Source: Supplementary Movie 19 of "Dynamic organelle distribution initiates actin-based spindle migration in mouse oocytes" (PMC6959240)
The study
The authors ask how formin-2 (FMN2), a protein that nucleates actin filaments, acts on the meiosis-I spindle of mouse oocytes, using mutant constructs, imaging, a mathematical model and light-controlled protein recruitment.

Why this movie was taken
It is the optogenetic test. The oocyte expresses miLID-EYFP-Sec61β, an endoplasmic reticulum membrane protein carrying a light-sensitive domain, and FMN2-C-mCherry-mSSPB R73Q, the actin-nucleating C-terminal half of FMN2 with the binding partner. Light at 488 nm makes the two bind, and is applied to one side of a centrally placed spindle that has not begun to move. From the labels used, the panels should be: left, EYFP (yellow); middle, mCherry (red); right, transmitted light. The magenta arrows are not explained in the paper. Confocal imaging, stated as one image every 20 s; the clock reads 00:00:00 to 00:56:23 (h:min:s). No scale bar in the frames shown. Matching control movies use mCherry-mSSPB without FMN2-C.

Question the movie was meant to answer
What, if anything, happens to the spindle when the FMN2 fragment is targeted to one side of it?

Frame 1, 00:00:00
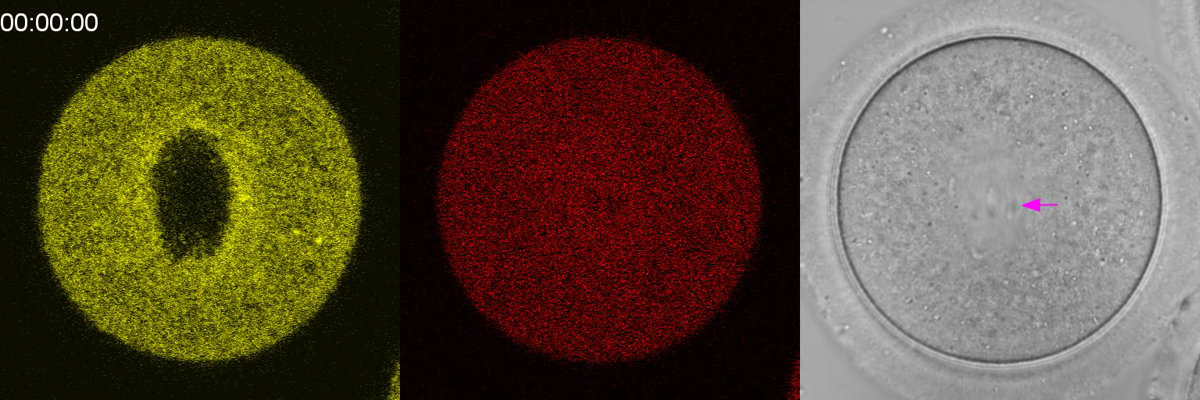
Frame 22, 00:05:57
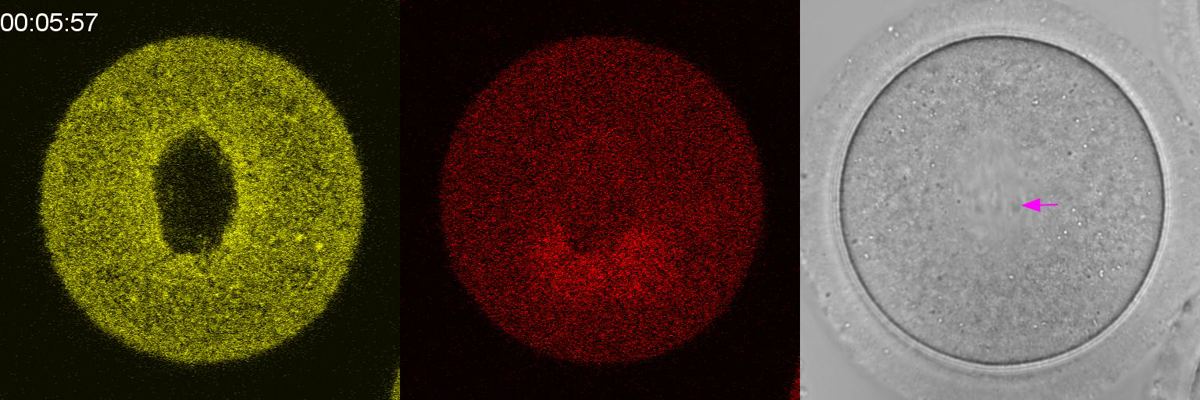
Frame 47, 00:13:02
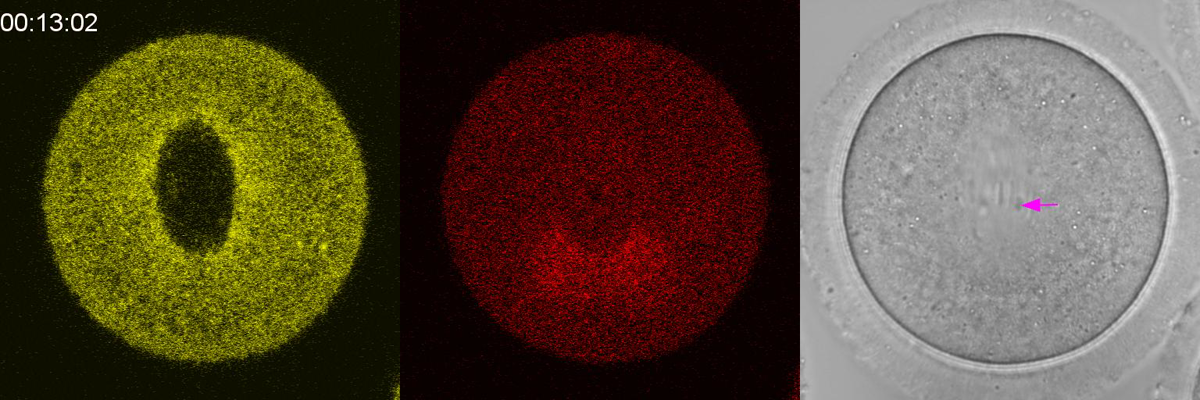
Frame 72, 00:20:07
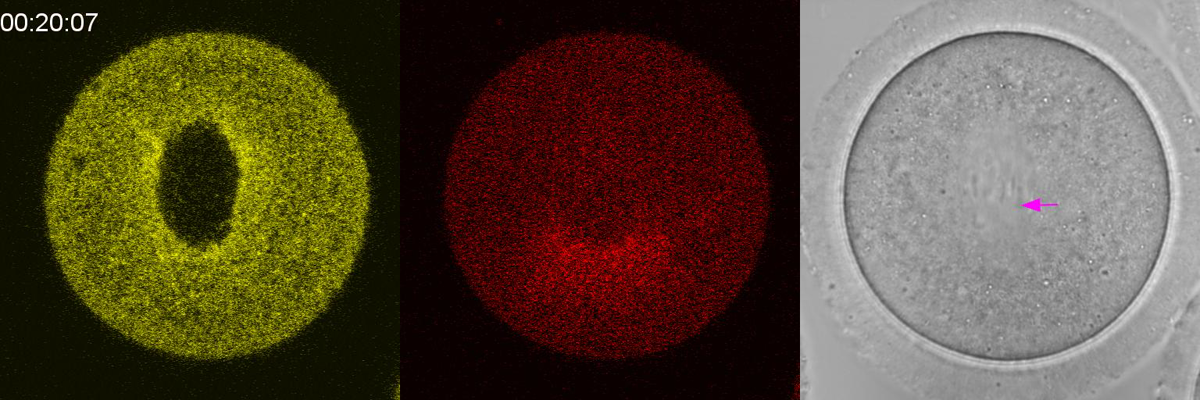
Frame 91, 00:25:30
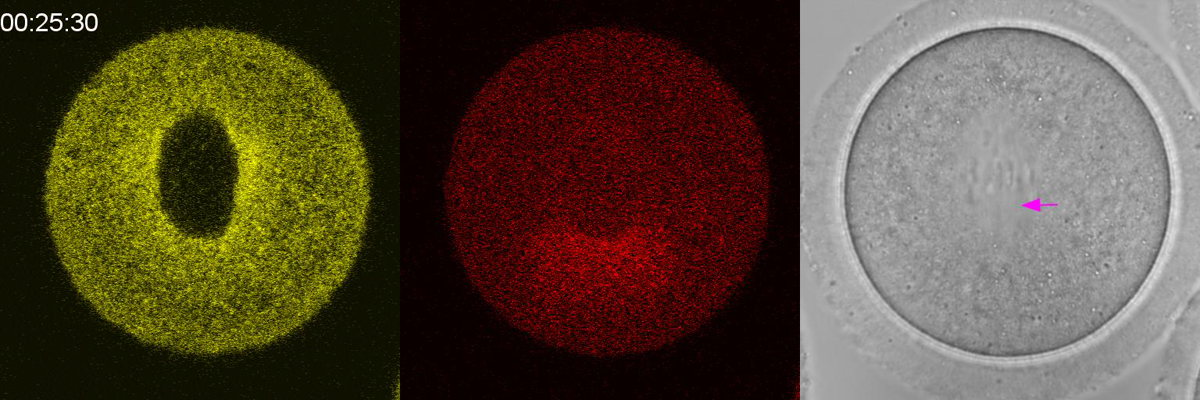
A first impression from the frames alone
Chromosomes travel farther than either spindle end, so the movement is not rigid. Frames: the notes put the chromosome shift at about 12-13% of the cell diameter, the trailing end at 8-9% and the leading end at only 2-3%. By eye, the row starts slightly nearer the targeted pole than the middle of the ER-free zone and ends slightly nearer the leading pole. A rigid spindle moved bodily would carry all three equally. Inference: either the chromosomes have shifted off the equator toward the leading pole (for example late congression, or unequal half-spindles under a one-sided load), or the ER boundary is a poor proxy for the spindle ends, with ER filling in ahead of the leading pole. Transmitted light also samples a thicker depth than the confocal plane, so tilt could contribute.

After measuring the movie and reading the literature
Chromosomes outrun spindle ends; tilt may explain it
In this mouse egg cell the chromosomes seem to move farther than either end of the spindle they sit in, but a single optical slice shifting through a slightly tilted spindle could look the same, and one control cell without the actin-making fragment shows the same shift.

What remains untested comes first: no z-stack, tubulin or pole marker exists for this oocyte, so the cause of the shift cannot be settled, and two indirect tests of my preferred cause failed.

What is seen: in this one oocyte the leading edge of the ER-free zone advances 3.0% of the cell diameter, the trailing edge 7.2%, the transmitted-light row 9.5% and the dark chromosome shadows 11.6%. The shadows share the confocal plane with the ER edge and go from about 0.6 to 0.35-0.42 of the zone length. The reader's observation holds, and the reader's refuting result did not occur. Part of the transmitted-light excess comes from a focus-like break at frame 21/22; after it that row moves 7.4% against 6.4% for the trailing edge.

What is inferred: a slice shifting through a slightly tilted spindle is my best guess, at about 50%. The section shrinks in length and width as the shift develops, and tilt improves a section model in all three segments with the shift but hardly in the two without it. Against it, step-to-step fluctuations do not co-vary as expected, the offset is not zero at the largest section (5.9 to 11.6 px), and the model is flexible enough to mimic a real shrinkage plus a real plate shift. Late congression, a misleading ER edge, and a genuine off-centre plate all remain possible.

Other movies: the shift toward the leading end is present in Movie 21, a control without FMN2-C, and in Movie 22 only after the light switch. It is reversed in Movie 20, on weak detections, and absent in Movie 9, a natural migration. That is 2 of 4 movies opened, or 3 of 5 oocytes. An effect of the targeted fragment is therefore not supported. The authors told reviewers that an earlier spindle was tilted, with a false ER asymmetry, and that Movie 9 has the entire spindle in focus. Movie 9 is still only one oocyte, and its zone lengthened somewhat.

In print: Fig. 5 and the text follow chromosomes and direction only. The nearest opened paper is the source itself; off-centre plates are known from human mitosis (PMC4536468). What is new is a caution for this oocyte: chromosome displacement in one slice may overstate spindle displacement. The direction is not in doubt here, because both ends and the row move away from the targeted side.

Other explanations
1. Late congression: about 18% as main cause. For: early shadows are scattered and a body at the targeted end seems to join the row (by eye). Against: the row passes the zone middle to 0.35-0.42, whereas congression should stop there; Movie 21 has a compact row at the start and still shifts.

2. ER edge a poor proxy for the poles, or real spindle shortening/narrowing: about 18%. For: in main and Movie 21 shortening comes mostly from the trailing side; the paper reports a slightly asymmetric ER during migration. Against: in Movie 9 the labelled chromosomes keep a near-constant place in the ER zone (1 oocyte). Not separable from tilt without tubulin.

3. True plate offset, i.e. unequal half-spindles: about 12%. For: in-plane shadows, sharing the plane with the ER edge, do not keep a constant fraction, so the reader's refuting result did not occur. If it exists it is not specific to FMN2-C: 1 of 2 controls shows it, and before the switch in Movie 22 FMN2-C does not produce it.

4. Noise, drift, thresholds: about 2%. Drift subtracted; zone ends followed the same trend at three thresholds.

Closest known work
Nearest opened paper: PMC6959240 (the source). Same oocyte and movie; its review file documents a tilt artefact in another spindle. What is left as new is only the comparison of row and ER ends in Movies 19-22.

PMC4536468 (opened, passages): off-centre metaphase plates and unequal half-spindles in human cells, which recentre before anaphase. Same: plate off the spindle middle. Differs: mitosis, centriole asymmetry, poles labelled in 3D.

PMC8077531 (opened, passages): actin cage and force transmission in mouse oocytes; cites work in which weakened force transmission misaligns chromosomes. Differs: no row-versus-pole tracking in the passages read.

PMC6168559 and PMC11095938 (abstracts only): formin-driven spindle movement after anaphase onset; FMNL2 and ER around the oocyte spindle. Neither abstract mentions plate position.

Eight searches found no report of the plate moving ahead of the poles during oocyte spindle migration; absence from an openly licensed, title-and-abstract search is weak evidence.

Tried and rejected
Cell drift as cause: subtracted, excess remains. Transmitted-light depth as sole cause: in-plane shadows shift more. Effect specific to FMN2-C: 1 of 2 controls shows it. Tests that did not support my reading: detrended covariation, step-to-step covariation and offset at the largest section. First tilt fit was unbounded and degenerate, discarded; bounded fits replaced it. Movie 20 shadows are weak (0-3 per block) and used for sign only. Movie 9 is one oocyte at 5-min intervals, and its ER zone also lengthened (132 to 148 px; lead 43, chromosomes 37, trail 27 px), so it is not perfectly rigid either; whether it is a projection was not established.

